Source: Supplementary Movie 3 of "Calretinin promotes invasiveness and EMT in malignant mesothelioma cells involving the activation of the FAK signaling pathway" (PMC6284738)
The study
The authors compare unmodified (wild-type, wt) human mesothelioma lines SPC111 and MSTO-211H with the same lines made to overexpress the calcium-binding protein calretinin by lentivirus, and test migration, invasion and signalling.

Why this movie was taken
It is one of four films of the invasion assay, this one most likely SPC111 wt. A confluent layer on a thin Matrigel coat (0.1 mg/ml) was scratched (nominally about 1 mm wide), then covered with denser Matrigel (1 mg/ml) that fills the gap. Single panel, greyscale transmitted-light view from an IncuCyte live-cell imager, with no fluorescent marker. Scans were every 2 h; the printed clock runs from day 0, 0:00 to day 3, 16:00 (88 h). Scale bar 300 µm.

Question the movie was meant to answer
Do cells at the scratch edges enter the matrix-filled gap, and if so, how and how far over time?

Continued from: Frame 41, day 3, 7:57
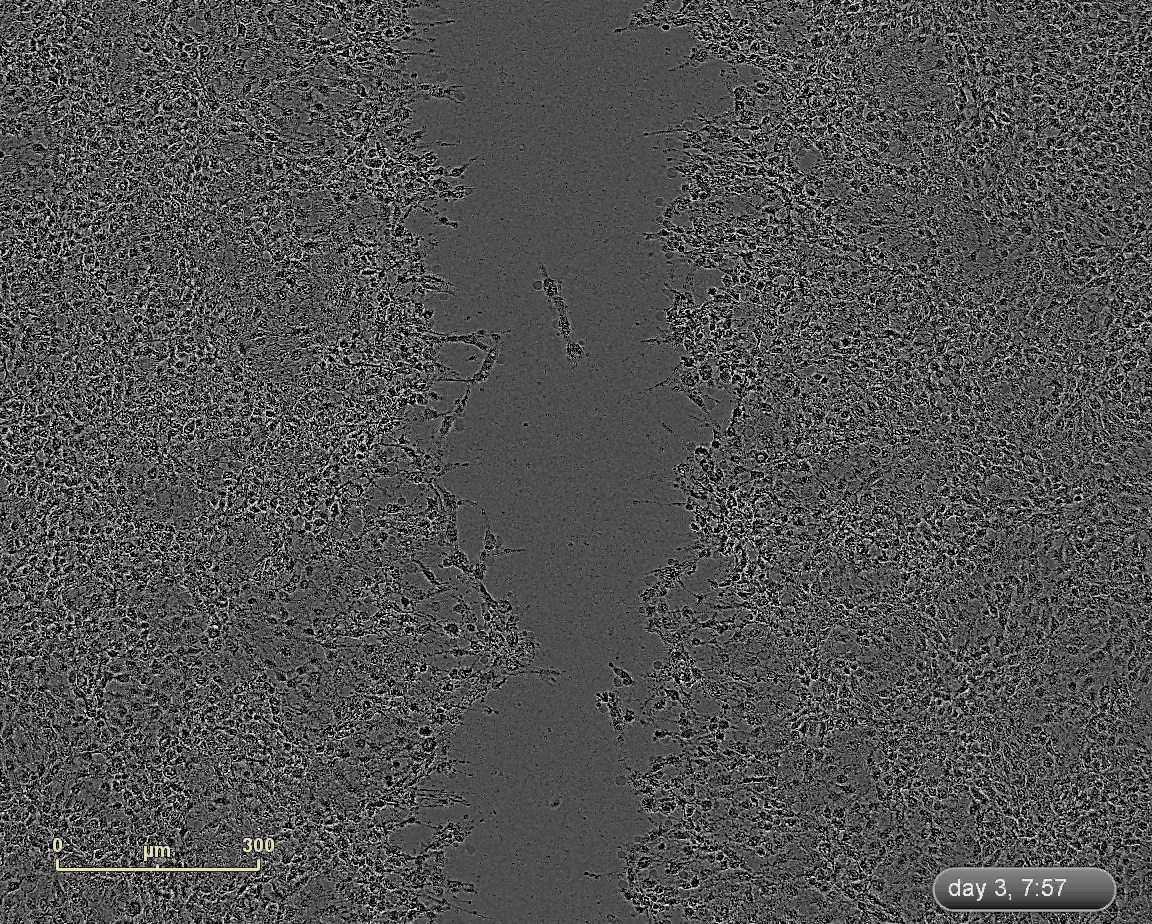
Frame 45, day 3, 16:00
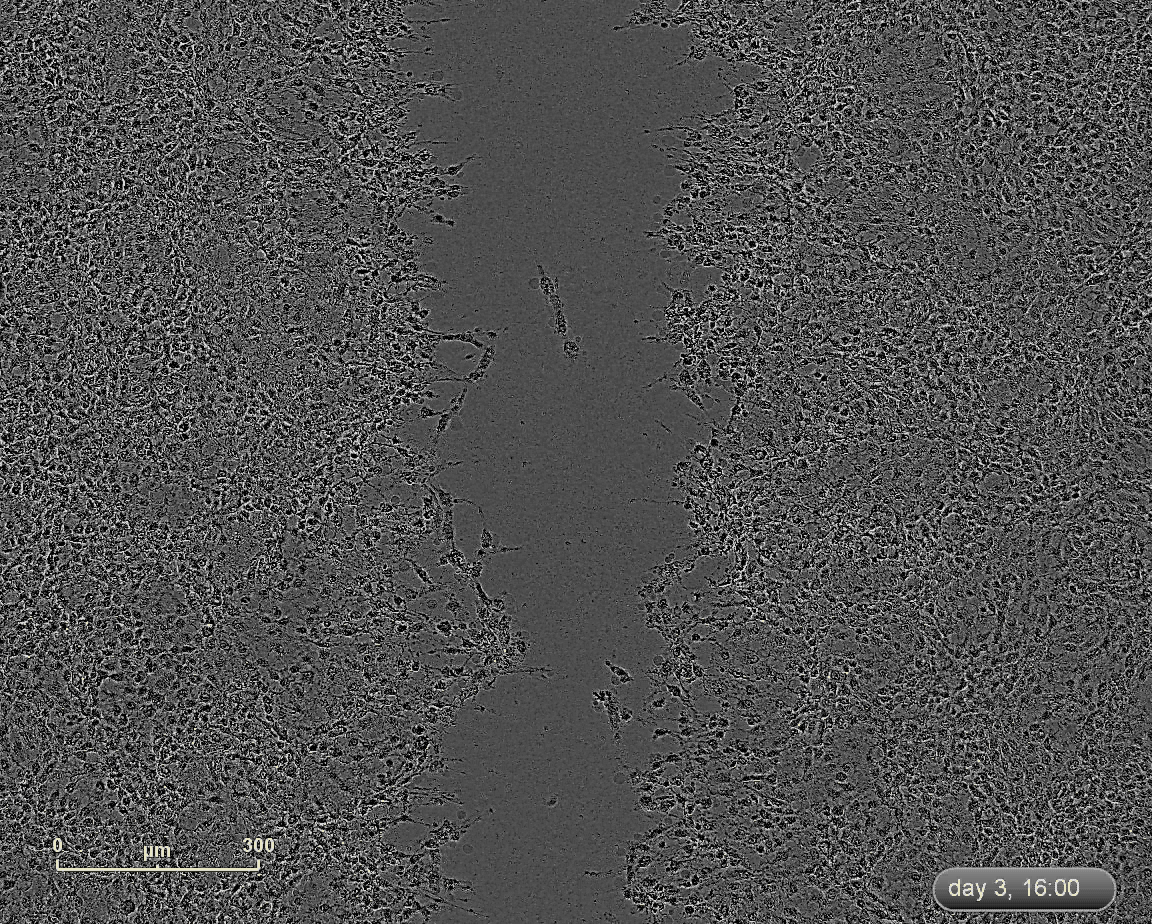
The edge cells stay inactive to the end, with no recovery of invasion. Most processes keep their outlines over these 8 h, apart from slight trimming at the tip of the left lower lobe, and the mid-gap cells stay thin, grainy and in place. The sheets on both sides keep sliding away from the gap, by another 4–5 µm near each margin, without visible rearrangement of their cells. Twenty hours of near-stillness at the edge with steady passive-looking recoil fits a lasting shutdown of actin turnover better than a pause, but the lack of widespread detachment leaves death unproven.

The remaining gap between cell bodies averages roughly 320 µm, a little over half its starting width, with nearly all the advance made in the first day. These cells therefore entered the matrix-covered gap mainly as a connected front, led by spindle-shaped edge cells, without closing it or sending out single invaders that crossed. The advance ended while the whole sheet was losing mobility, so the cause probably lies partly in crowding or a general fall in motility, with matrix resistance added; later decline then fixed the outcome. Calretinin's role needs comparison with the overexpressing line.

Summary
Losing neighbours at a scratch probably frees mesothelioma edge cells to polarise, protrude through actin assembly, grip matrix and pull the attached sheet forward. Here, compact edge cells at 0 h became spindle-shaped, with prominent leaders by about 6 h. Both margins advanced mainly as a connected front, at about 8 µm/h per side until 12 h and 3–4 µm/h until day 1, 0:00, narrowing the gap between cell bodies from roughly 570 to 305 µm.

The front had almost stalled by day 1, 8:00, and the sheet behind it lost its mobility over the same hours: its cell pattern, at first remade between scans, was nearly fixed from about day 1, 10:00. Edge cells still remodelled their protrusions, and by day 1, 20:00 processes of two facing lobes met or nearly met. By day 2, 2:00 one cell of that contact had collapsed, and no bridge formed. From day 2, 10:00 the right lobe condensed, and from about 14:00–16:00 both sheets recoiled slowly until the end, while edge cells became nearly still and large blebs probably formed. About 320 µm stayed open. Crowding, a general fall in motility or matrix resistance could have caused the stall; late decline from exhausted medium is a guess.

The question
Partly answered. Edge cells do enter the matrix-covered gap, mainly as a cohesive front led by spindle-shaped cells. The 0 h and day 1, 0:00 frames show this: the gap loses nearly half its width, roughly 130 µm per side. Day 1, 20:00 shows little further net advance, while day 2, 20:00 and day 3, 16:00 show retraction and recoil without closure. No single cell crossed, and the mid-gap cells descend from a pair left by the scratch. The movie cannot show whether cells tunnelled through gel or crawled beneath it, what stopped them, or what calretinin does. In the companion film that is probably the overexpressing line, the sheet keeps rearranging to the end and cells bridge the gap in places. In mouse mesothelial cells calretinin speeds scratch closure (PMC4699379). One film per line, with inferred identities, cannot prove the link here.

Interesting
First, the front and the whole sheet lose mobility together, between about day 0, 20:00 and day 1, 10:00, while edge protrusions stay active. Crowding may jam the layer, but the isolated mid-gap cells also barely travel, although one of them probably divided near 22 h, so neighbours are not the only brake. I am confident of the pattern, not the cause; vary seeding and gel density, inhibit metalloproteinases and track labelled nuclei in 3D.

Second, from 4–6 h the sheet gathers into cords around flat islands, which are largely obscured by day 1, 20:00. Cells may pull on matrix before crowding fills the spaces. I am fairly sure of the pattern; test with traction beads, a myosin inhibitor and EdU labelling.

Third, from day 2, 14:00–16:00 both sheets slide away from the gap almost as rigid blocks, about 14 µm per side near the margins by the end, as isolated cells bead and bleb. This suggests a shared cause such as depleted medium, with stored tension released. The recoil is clear, the cause uncertain; refresh medium beforehand and add viability and caspase dyes.

